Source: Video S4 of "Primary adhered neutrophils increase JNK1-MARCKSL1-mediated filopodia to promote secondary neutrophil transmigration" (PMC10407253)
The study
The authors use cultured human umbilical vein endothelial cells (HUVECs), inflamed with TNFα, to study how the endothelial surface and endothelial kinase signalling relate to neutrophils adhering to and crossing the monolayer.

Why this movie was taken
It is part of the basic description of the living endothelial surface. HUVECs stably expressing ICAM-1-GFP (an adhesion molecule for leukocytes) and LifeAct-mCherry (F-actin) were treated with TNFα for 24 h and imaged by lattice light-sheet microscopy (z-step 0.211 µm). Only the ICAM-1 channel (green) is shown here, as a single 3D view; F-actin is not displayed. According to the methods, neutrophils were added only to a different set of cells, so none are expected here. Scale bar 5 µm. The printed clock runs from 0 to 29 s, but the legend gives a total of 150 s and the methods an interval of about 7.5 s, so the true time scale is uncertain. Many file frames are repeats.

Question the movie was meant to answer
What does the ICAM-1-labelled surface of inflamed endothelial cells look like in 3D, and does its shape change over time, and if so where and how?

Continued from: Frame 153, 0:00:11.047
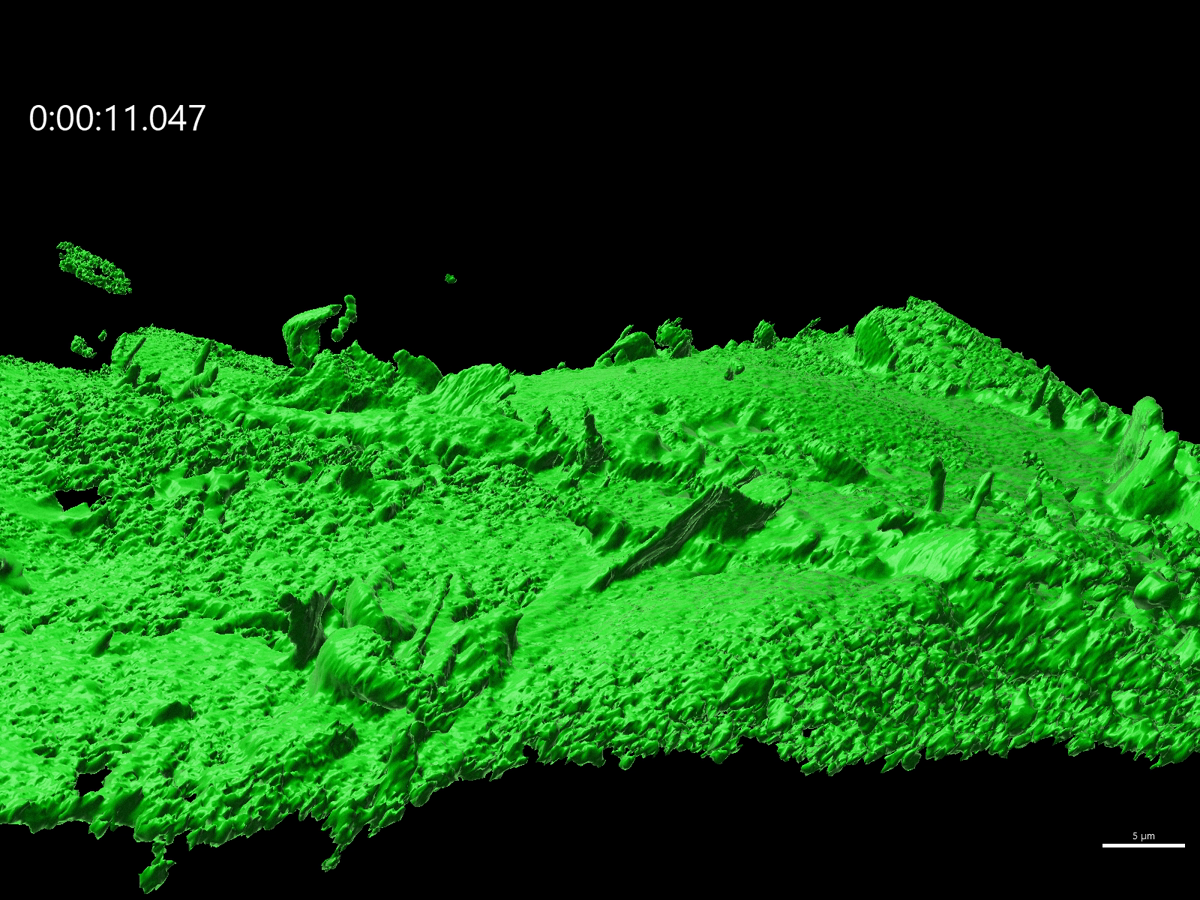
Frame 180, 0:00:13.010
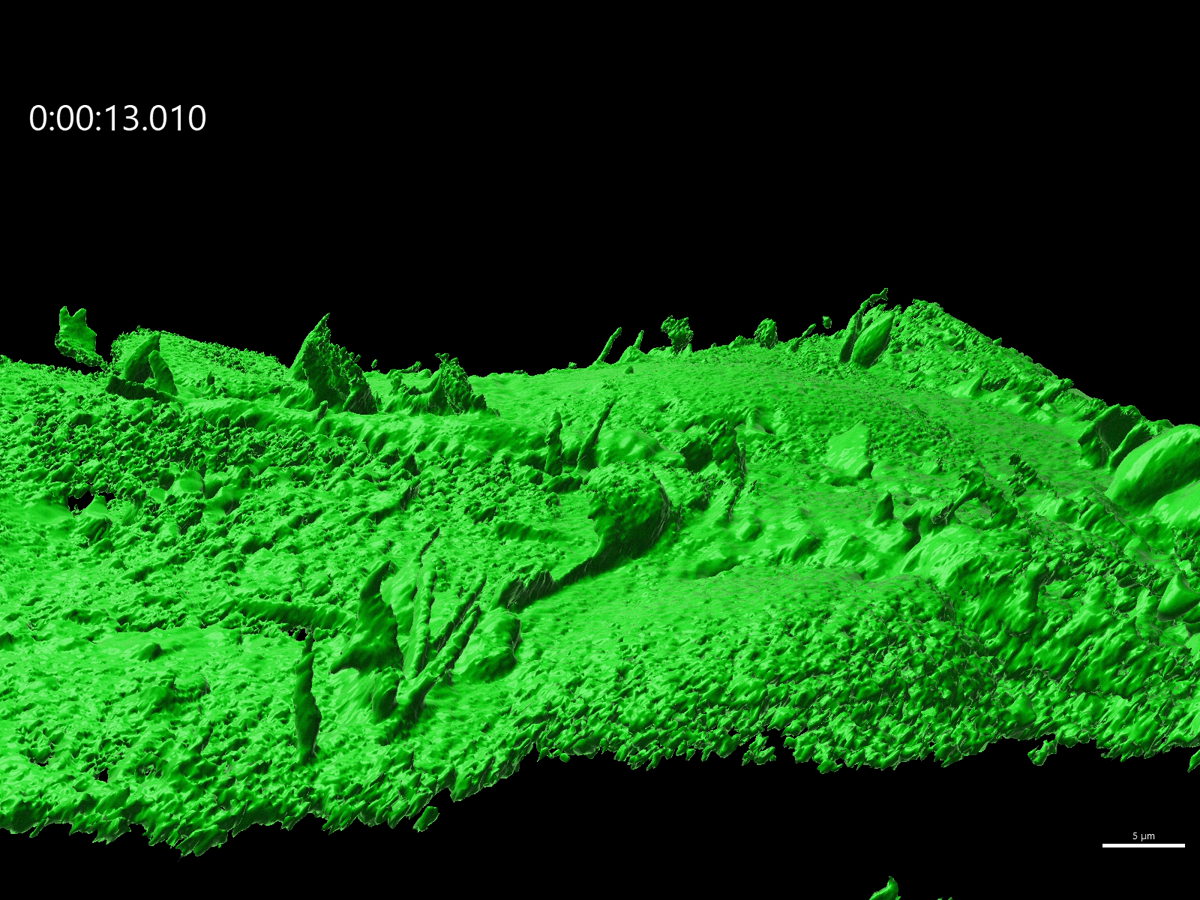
The foreground site rebuilds within two abrupt steps, so the lull I described as folding shifting away was only brief. The curled fold first lifts into a tented sheet with a slanted edge. One step later, several straight fingers, each several micrometres long, fan out from about the same base beside a pointed blade. Actin bundles may have been stiffening the sheet and remained when the web between them withdrew. Comparable "tent-pole" ruffles are known from RAW 264.7 macrophages, though other macrophages can lack them (PMC8355319). F-actin is not shown here, and thin membrane below the rendering threshold could also make ribs look like separate fingers.

Mid-surface, the long ridge rises into a winged sheet, then curls into a hood, without visible closure. Toward the rear, broad ragged flaps stand up, then narrow to a pointed blade and a lower remnant. On the far flank, the walls give way to a smooth, rounded lobe that lasts through both steps, perhaps a broad curved ruffle or a bleb. Sheets and fingers thus seem to be interchanging states of the same active sites.

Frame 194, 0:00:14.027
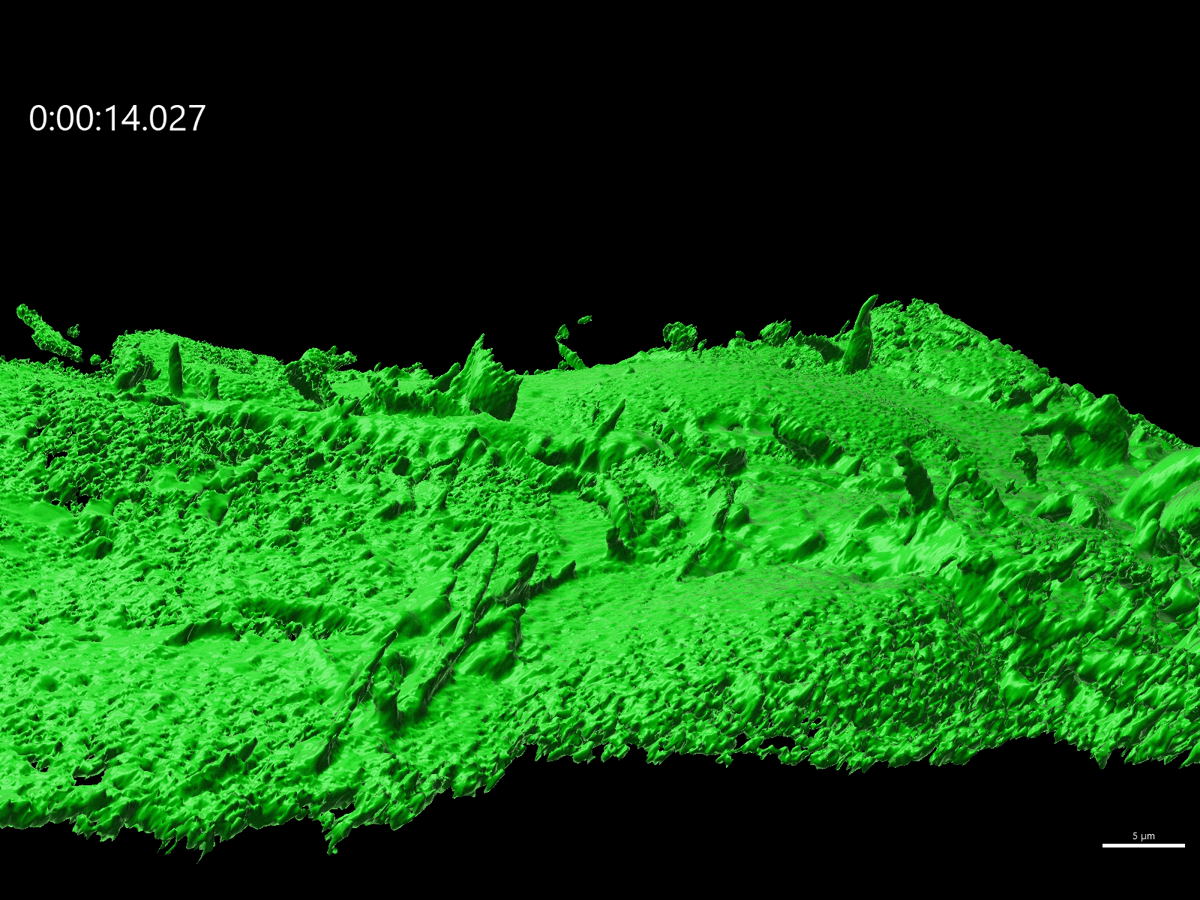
The cells lose sheet membrane faster than fingers in this single abrupt step, which supports ribs of bundled actin outlasting the web between them. In the foreground, the pointed blade is gone, but several long, straight fingers remain, now tilted low and nearly parallel over short folds at the same base. They may be the earlier fingers toppling together as support at the base weakens, although replacement between volumes is possible.

Mid-surface, the hood and its long ridge collapse to a small ragged curl beside smoother membrane. The hood shows no closure before it disappears, so a failed ruffle is likelier than uptake, though this surface view could miss an internalised vesicle. Toward the rear, the pointed blade shrinks to a ragged stub while the neighbouring remnant rises into a pointed sheet. Nearer the far flank, a stout finger rises. The smooth lobe persists but is now creased; shape alone cannot tell a curved ruffle from a bleb, and a companion LifeAct view shows no clear F-actin in it. Cell contours still hold.

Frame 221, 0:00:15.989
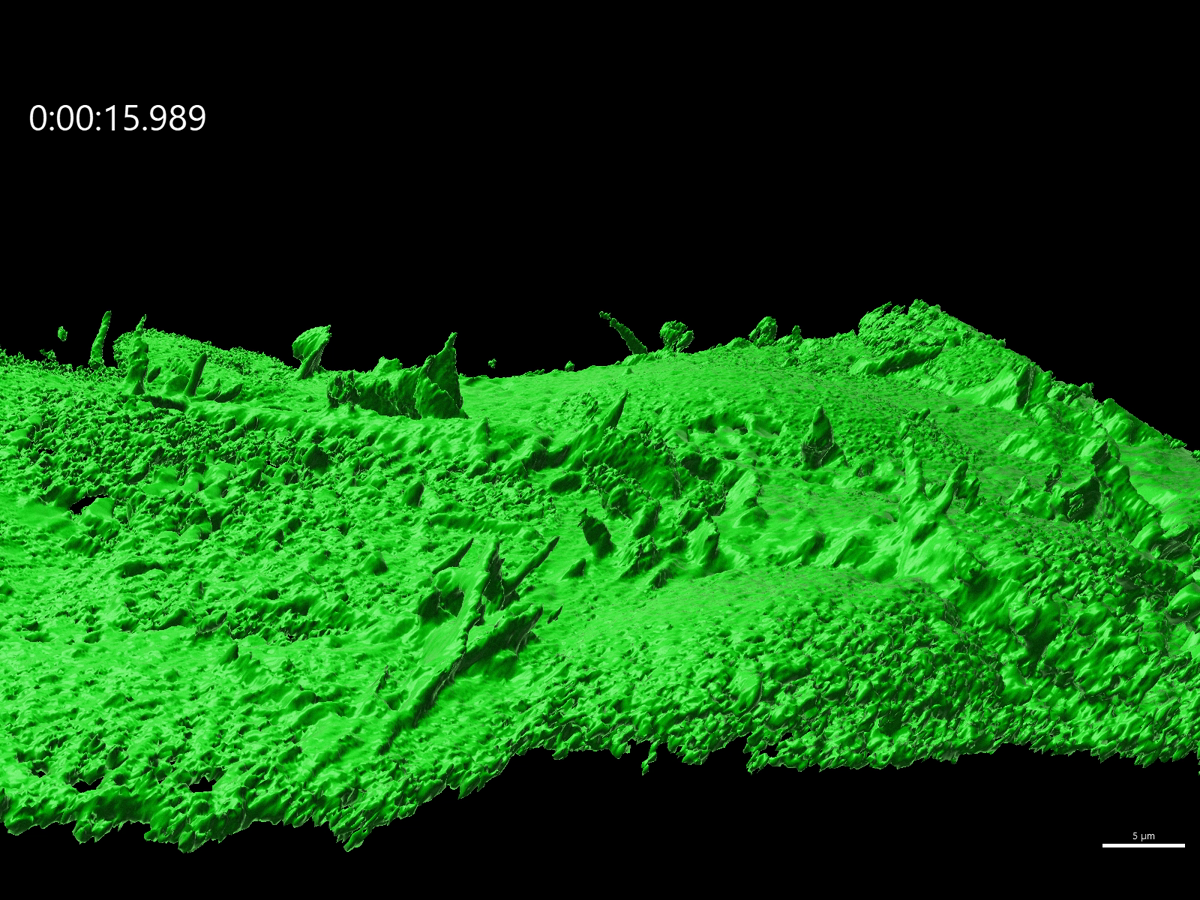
The foreground site regains sheet membrane among its fingers in one abrupt step, so the toppling I suggested was at most partial and did not end its activity. The longest outer finger is lost, while a low, straight ridge now runs from the front of the site into a pointed, winged sheet, with a separate slanted finger and a broad fold alongside. Branched actin may be refilling the web between surviving bundles, though neighbouring fingers could also have folded together.

Mid-surface, the ragged curl gives way to a scatter of short, pointed flaps, and a forked pair of fingers replaces the stout curled projection nearby. Toward the rear, the pointed sheet becomes a tall blade on a low wall, and a leaf-like flap and slender fingers rise beside it. The far-flank lobe breaks up into ragged folds; a ruffle crumpling or a bleb retracting could both look like this. The stout finger near it disappears. The broad cell contours still hold, so this remains local remodelling.

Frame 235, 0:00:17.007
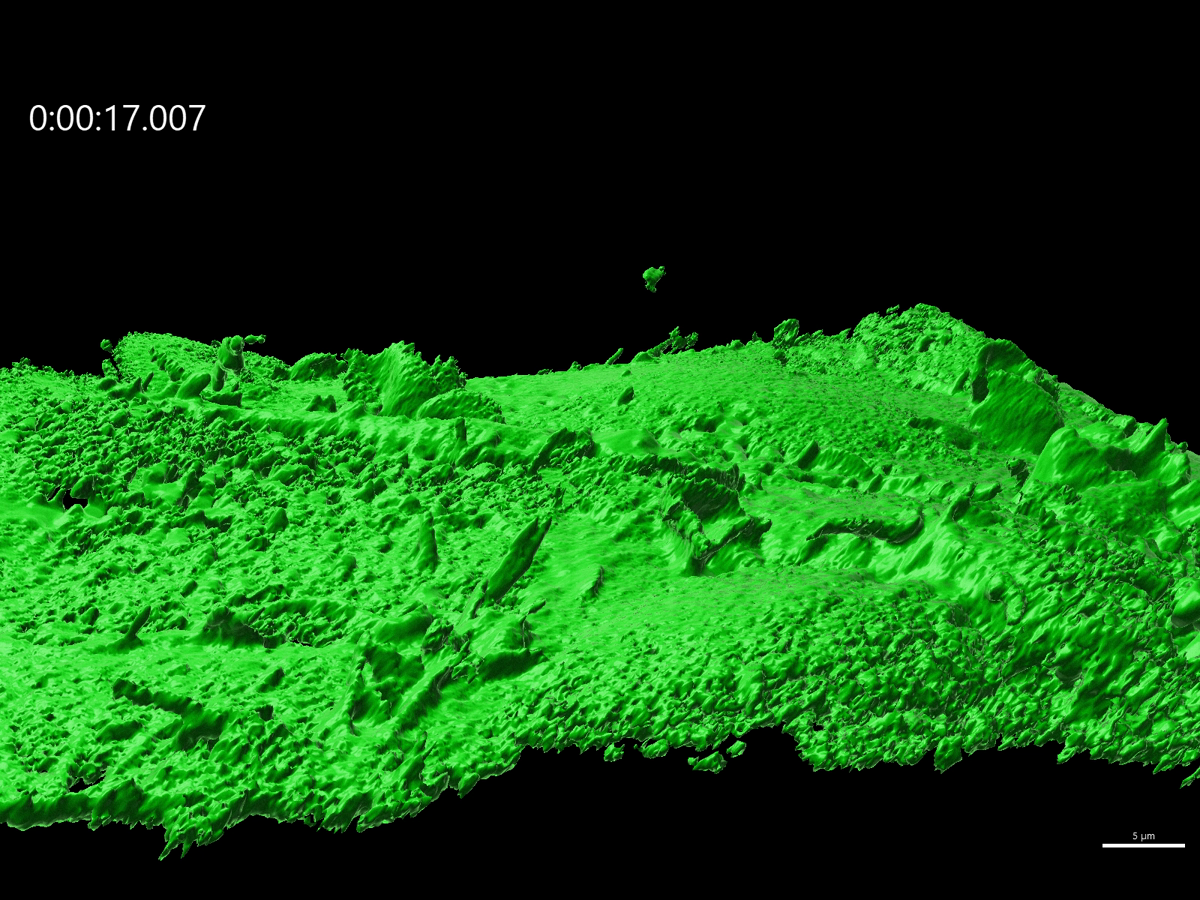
The tallest folding moves to the far flank while the foreground site subsides, again without the cell bodies shifting. Over two abrupt steps, the long foreground ridge first holds, with small rounded flaps beside it, then breaks into low, crumpled folds, leaving one slender blade leaning away. Low folds also appear on nearby membrane that had carried mostly bumps, so activity is not strictly confined to the established sites, although toppled sheets could also account for them.

Mid-surface, the scattered flaps are replaced by a broad, ragged sheet, which then gives way to low, curved ridges. Toward the rear, the blade broadens into a ribbed sheet and then a frayed fan with a rounded flap. On the far flank, hollowed folds give way to broad, upright sheets. New branched actin could raise them, but a companion LifeAct view shows no clear F-actin in these particular sheets, so their driver is uncertain. An isolated ICAM-1-positive piece now sits above the surface; it could be a shed fragment or the tip of a protrusion whose thin stalk falls below threshold.

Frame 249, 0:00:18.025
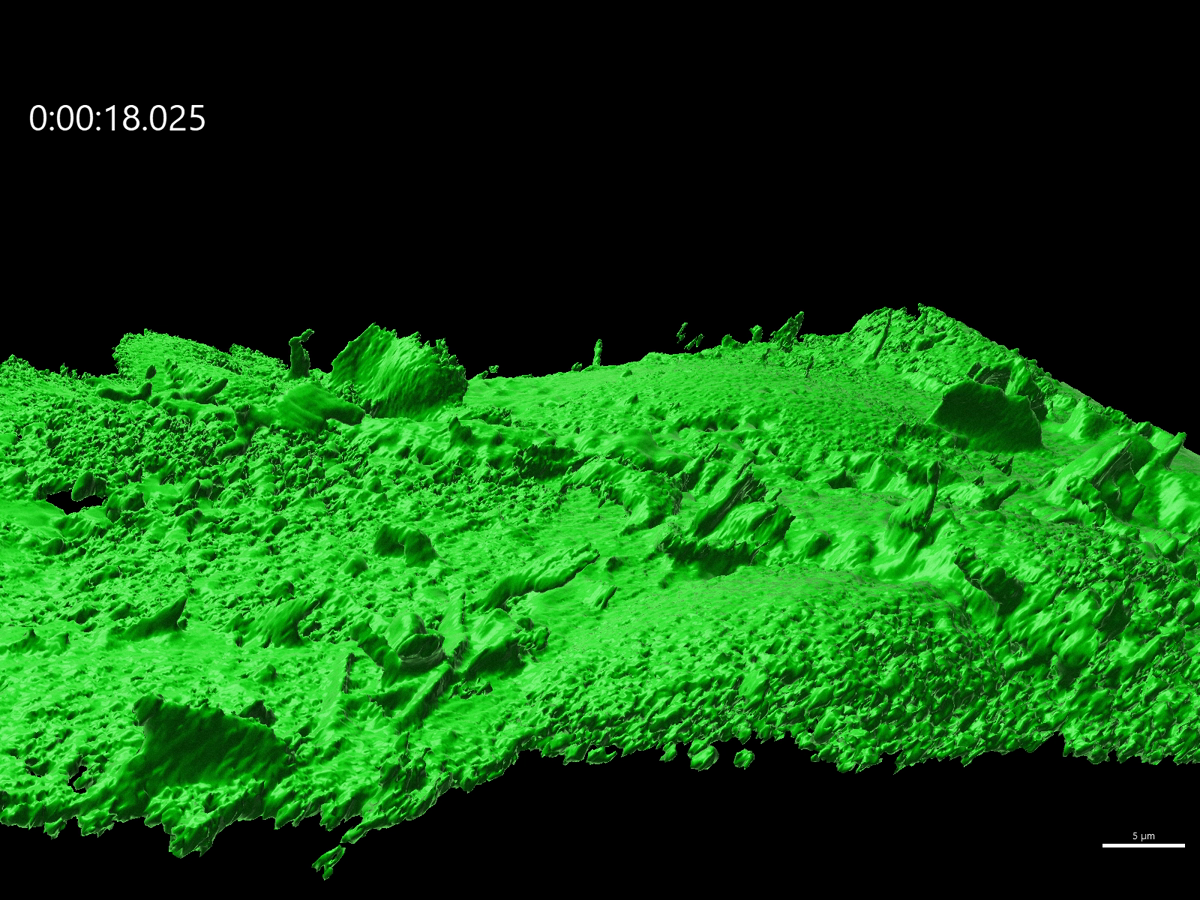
The cells raise a new tall sheet outside the established foreground site, in one abrupt step. It is several micrometres high and stands near the low fold that had just appeared on bump-covered membrane. That fold was therefore probably the start of a ruffle rather than toppled membrane, and new Arp2/3-branched actin is the likely driver, though this site could have been active before. Activity is thus less tied to fixed sites than I first suggested.

At the older foreground site, the slender blade gives way to a low ridge along the surface, as if it fell over, while a small ring-like fold forms among the crumpled ones. The ring could be a tiny cup, but no closure is visible. Mid-surface, the curved ridges are replaced by slanted blades and a thin finger. Toward the rear, the frayed fan becomes a fuller, rounded sheet. On the far flank, one broad sheet stands upright on the smooth membrane while its neighbours shrink to pointed folds. The isolated ICAM-1-positive piece is gone, which fits either a drifting fragment or a withdrawn tip. The broad cell contours hold.

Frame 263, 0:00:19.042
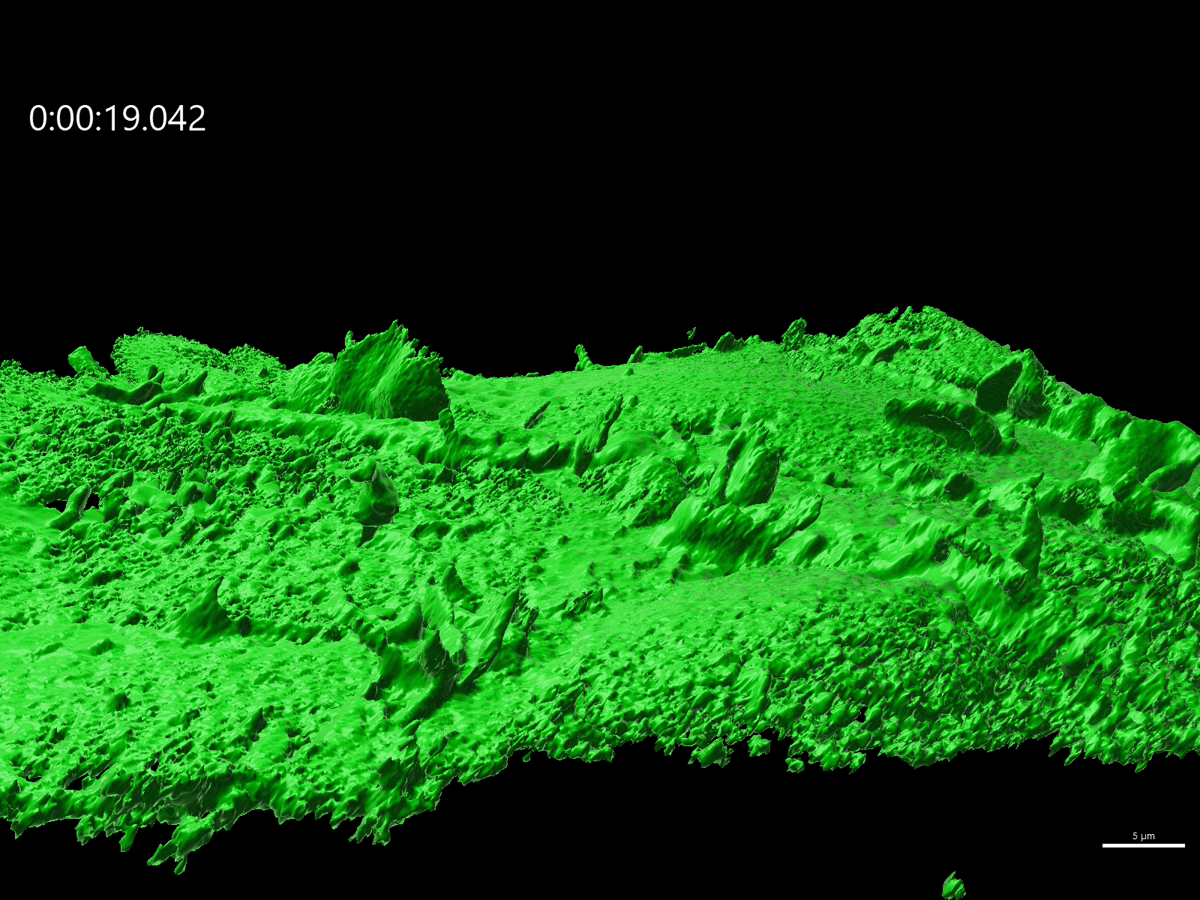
The cells withdraw the new tall foreground sheet in one abrupt step, leaving mostly bump-covered membrane and no large folds. Because earlier collapses left long ridges, this one looks more like retraction, with actin disassembling and membrane returning to the surface, though the sheet could have toppled beyond the nearby edge of the volume. It stood tall in only one volume, so if volumes are about 5 to 7.5 s apart, it lasted under roughly 10 to 15 s.

The older foreground site rises again as its ring and low ridges give way to upright, pointed folds and fingers. The ring was therefore a brief fold, with no closure seen. Mid-surface, slanted blades become a broad fold with a leaf-like sheet behind. Toward the rear, the rounded sheet sharpens, and the loss of a smaller flap uncovers the long, low ridge that has run beside it in earlier volumes. Its persistence while neighbouring folds turn over suggests a cell border or stable fold. On the far flank, the tall sheet is replaced by a low, arched fold. A new isolated ICAM-1-positive piece lies off the surface, of unknown origin. Cell contours hold.

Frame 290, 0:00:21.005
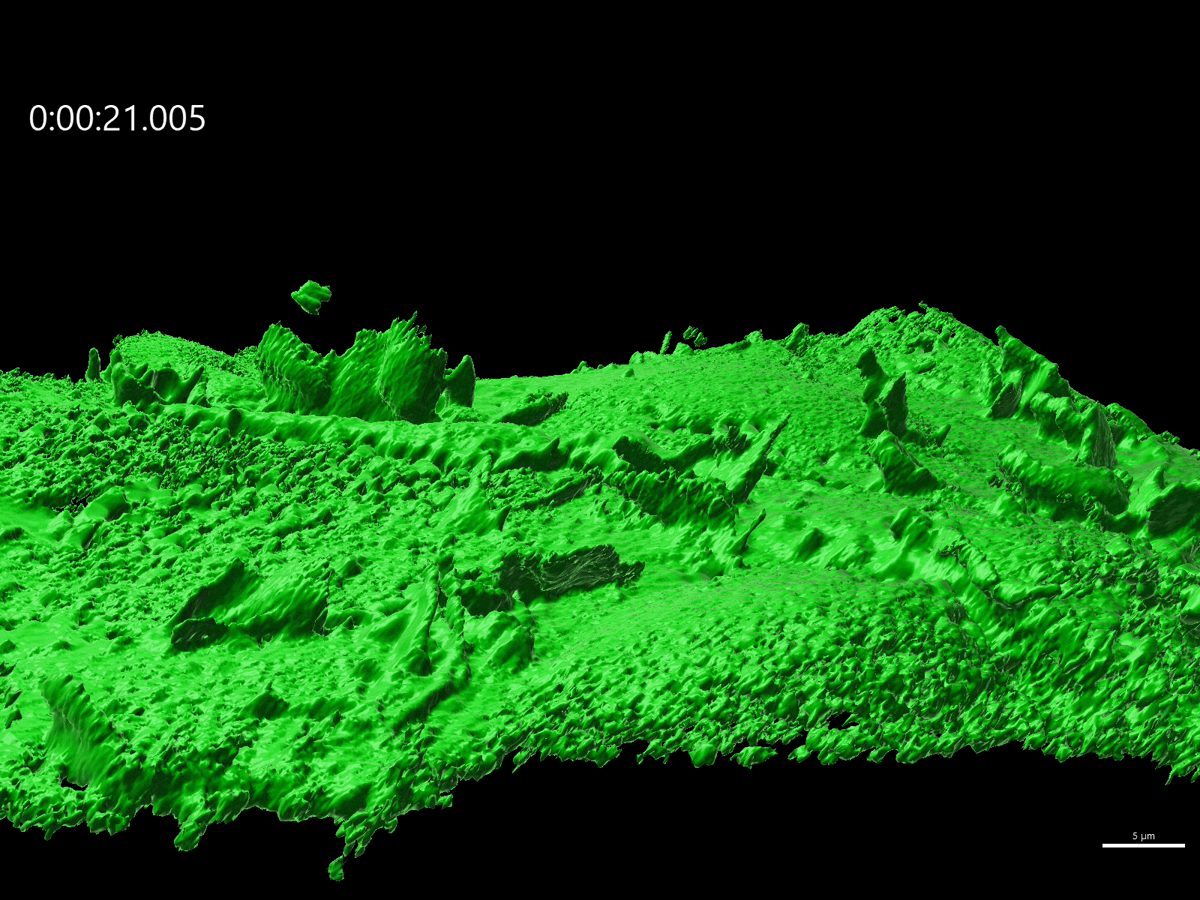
The cells raise long sheets at several sites over two abrupt steps, and low ridges seem to be one of their starting forms. At the older foreground site, the upright folds first give way to a ragged hollow with a tall finger, and then to twisted folds. About 10 µm behind it, along the edge of the smooth bulge, a straight, low ridge appears and is then replaced by a broad sheet roughly 10 µm long. This is a separate site, closer to mid-surface. New branched actin along the ridge could raise such a sheet, so low ridges need not all be toppled ruffles. Beside the older site, a pointed fold likewise widens into a long, creased sheet.

Near the foreground edge, a tall sheet rises on bump-covered membrane and persists, narrower, into the next volume, so ruffle lifetimes vary. The rear sheet broadens into a notched wall, and the mid-surface folds become long ridges with a slanted finger. By contrast, the rear's long, low ridge holds in place, perhaps a cell border or stable fold. The earlier isolated piece is gone and another appears above the rear wall, perhaps a protrusion tip whose thin stalk is not rendered.

